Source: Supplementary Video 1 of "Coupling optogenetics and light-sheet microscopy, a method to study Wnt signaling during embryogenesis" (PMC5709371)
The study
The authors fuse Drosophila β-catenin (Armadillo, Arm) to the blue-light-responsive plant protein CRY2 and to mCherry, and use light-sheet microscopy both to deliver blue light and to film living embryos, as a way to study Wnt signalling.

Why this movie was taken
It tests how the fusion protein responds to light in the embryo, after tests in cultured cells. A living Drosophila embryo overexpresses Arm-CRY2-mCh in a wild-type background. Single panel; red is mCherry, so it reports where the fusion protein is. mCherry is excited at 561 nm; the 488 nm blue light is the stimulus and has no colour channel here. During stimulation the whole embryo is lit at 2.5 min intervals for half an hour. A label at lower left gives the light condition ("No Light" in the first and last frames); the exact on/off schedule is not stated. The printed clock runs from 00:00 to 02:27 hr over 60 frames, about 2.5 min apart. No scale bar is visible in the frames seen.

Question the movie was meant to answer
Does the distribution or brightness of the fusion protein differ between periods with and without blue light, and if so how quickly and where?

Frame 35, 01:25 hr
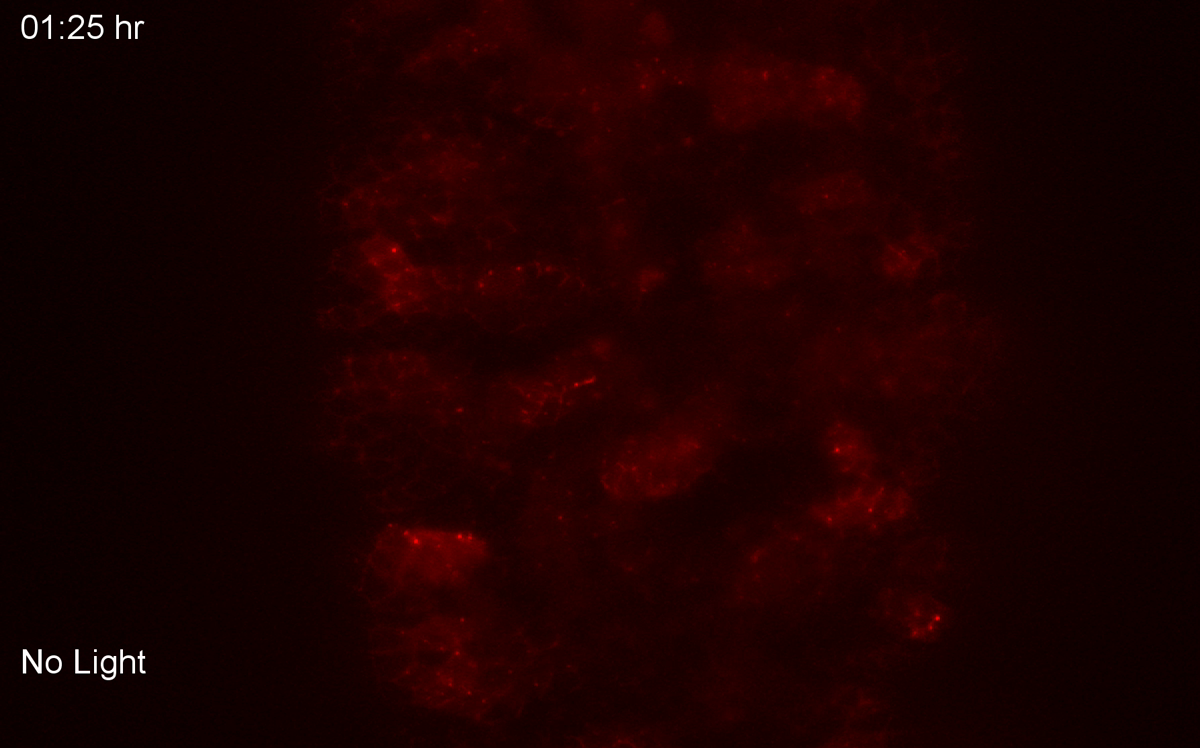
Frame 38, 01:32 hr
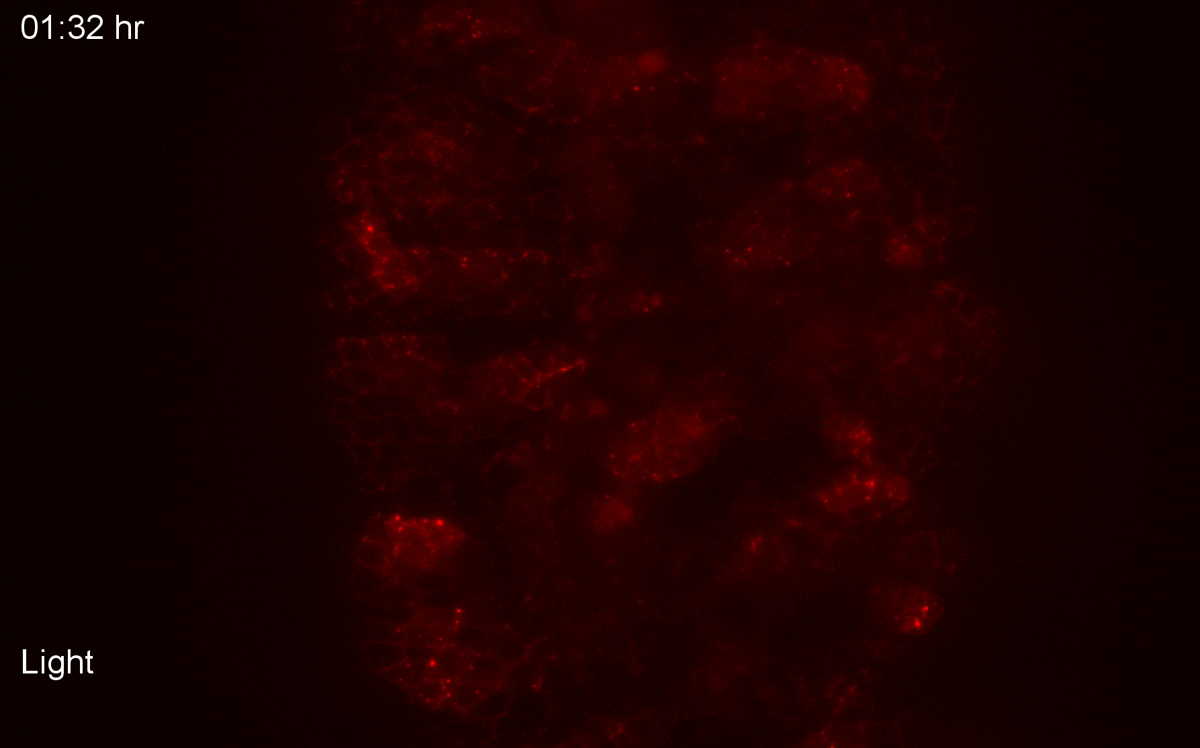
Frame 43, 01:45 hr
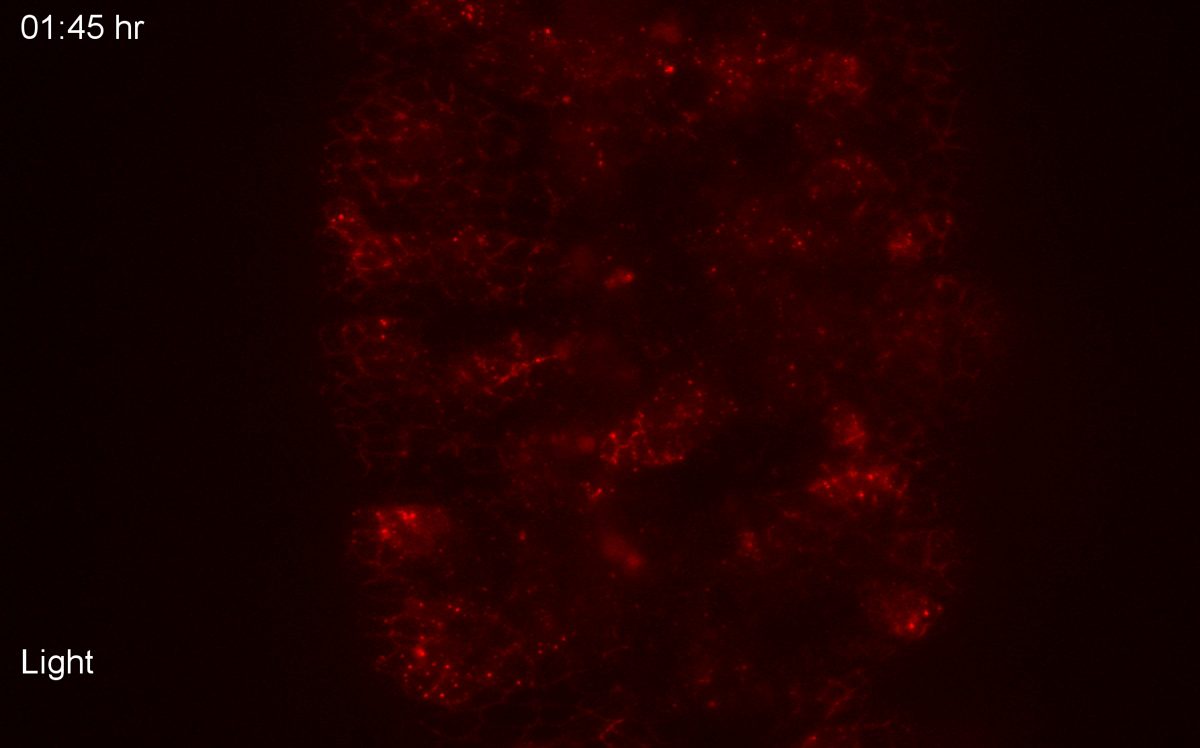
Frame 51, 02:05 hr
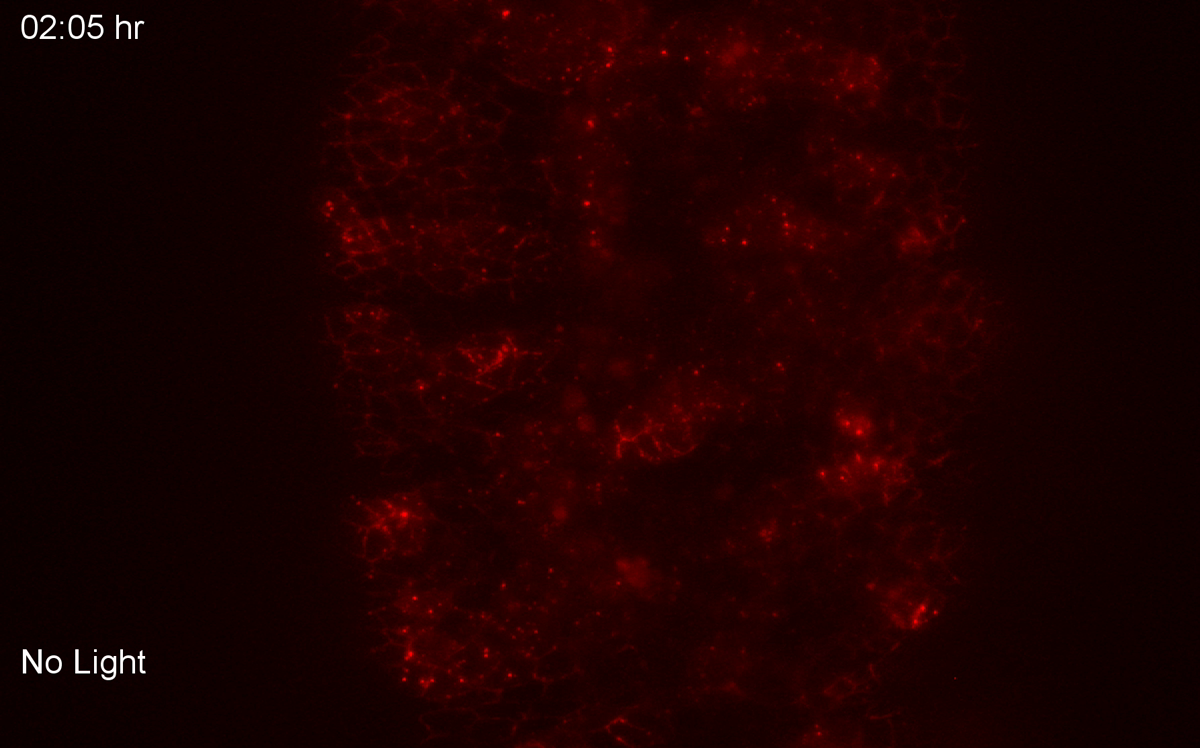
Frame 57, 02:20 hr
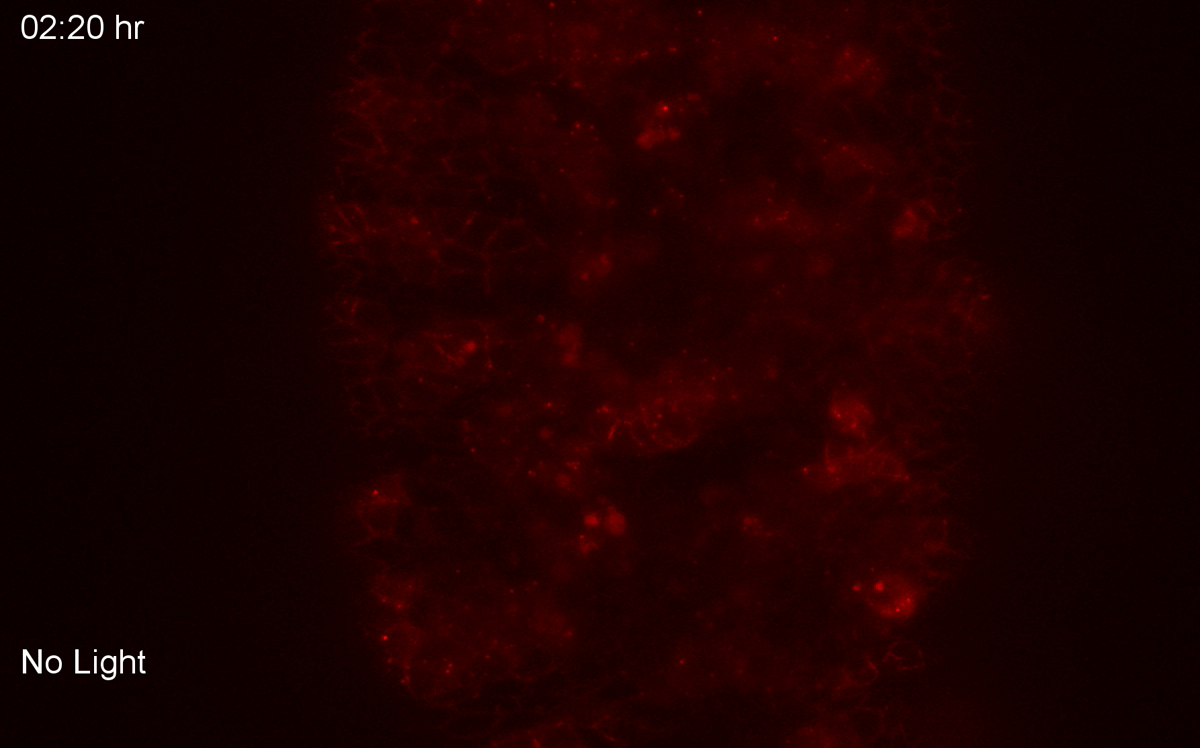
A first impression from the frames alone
The second light bout builds Armadillo into border-following chains and lines, where the first built round scattered puncta in the same groups. In the first bout (00:37 to 00:57) the central patch fills with separate, mostly round spots. In the second it makes branched beaded chains by 01:40 to 01:45, then short roughly parallel border lines by 01:52. The bright flank group changes the same way, from speckled to an outlined network. The same switch therefore gives a different arrangement about an hour later. My inference is that a first cycle of clustering may move the fusion to adherens junctions, or that maturing epithelium offers more cadherin anchorage. A shifted optical section is the main rival, because cell shape and depth also changed.

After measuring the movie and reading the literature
Light-clustered Armadillo looks somewhat more line-like later
In one fly embryo given two half-hour periods of blue light, the light-clustered β-catenin fusion was arranged in more line-like patterns in the second period in 5 of 9 measured cell groups, but one group went the other way, and the movie cannot tell whether light history, age or cell movement is the cause.

What cannot be shown comes first. This movie has one embryo, one channel, no membrane marker and no embryo lit for the first time at the later age. Whether the lines are junctions, and whether light history or age matters, is untested.

The reader saw the β-catenin fusion form scattered dots in the first light bout and border-like lines in the second. By eye this fits the central patch: mostly dots at frames 15-18, short parallel lines at frames 46-52. But chains appear at frames 23-26 and a branched network at 28-31, before the second bout, and other cells are outlined from the first bout.

I measured nine groups with an oriented-line score. Five of nine are higher in bout 2 with intervals above zero, including both bright left-flank groups; two of the five are doubtful, because other cells enter the window (D) or line amplitude falls (I), leaving three of nine cleaner rises. The central patch itself is not resolved (+0.024, interval -0.010 to 0.058), though at matched spot density and brightness it is higher in 8 of 8 frames. Two groups do not change and one, beside the midline, goes down. The scores stay within the range that dots alone can give in synthetic images, so the effect is small.

A different measure, line-to-spot amplitude, rises clearly in only two of nine groups. This weakens my first explanation, that lines stand out because dots become weaker. Also against it, only the central patch clearly becomes more line-like within bout 1. Video 2B seems to pass from dots to borders by eye, but its measurement does not rise. None of the four other movies opened repeats two bouts.

The light-history idea is not excluded. Against it, the film opens with bright spots that decay without light, 272 to about 110, which suggests earlier activation (inference). A single shifted section is unlikely, since the Methods describe maximum projections, but tilt and slice choice remain.

My preferred reading, at about 0.45, is that light brightens a border-associated pool as well as cytoplasmic dots, and that their visible mix varies between groups as the epidermis changes. Outlines seen in the dark before bout 1 support this. Junctional Armadillo and membrane-favoured CRY2 clustering are already known. The source paper shows both light periods in Fig. 1D and reports repeatable puncta, but does not compare arrangement; Fig. 2 does not either. This is a minor, mixed new case.

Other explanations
(1) Light history (a first cycle moves the fusion to junctions): not testable, because age and history are confounded. Against: central-patch lines begin inside bout 1; C goes the other way; the film opens with decaying bright spots, which suggests activation before recording (inference), so bout 1 may not be the first exposure. For: the rise in 5 of 9 groups is mostly between, not within, bouts. About 0.15. 
(2) Projection, tilt or slice choice: Methods describe maximum projections of in-focus z-slices, so one shifted section is unlikely, but tilt or slice choice is not excluded, and the mixed signs across groups would fit. About 0.2. 
(3) Different cells in the tracked windows: likely for D, possible for B and F, less so for the central patch. About 0.1. 
(4) Dot density or merging: matching for density and brightness keeps the rise in A, F, H, I and D but weakens B to 4 of 7. About 0.1.

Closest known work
Nearest opened paper: PMC5709371 (source): same movie, reversible and repeatable puncta; left over is only the modest, mixed change in arrangement between bouts. PMC1762359 (opened at passages): Arm is a major adherens-junction component and is asymmetric at the membrane in the late embryonic epidermis; same protein and tissue, no CRY2 and no light cycles. PMC5482817 (opened at passages): CRY2 clustering is reversible, and membrane tethering promotes it by raising local concentration; cultured cells, not Arm. PMC6406598, PMC13589145 and PMC2483348 were seen as search openings only. No search returned the dot-to-line change for light-clustered Armadillo.

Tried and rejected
Hessian line fraction and component elongation: weak and noisy; tracking poor after about frame 52. Frame-level Mann-Whitney p values treat serial frames as independent and were replaced by block-bootstrap intervals. Line-to-spot amplitude: dense synthetic dots also give line signal (6.8 v 1.5), and it supports the shift in only 2 of 9 groups. The claim that borders emerge generally as dots weaken was withdrawn. Video 2B as a repeat was withdrawn, since its measurement does not rise. Display scaling: fixed and per-panel grey ranges show the same pattern.

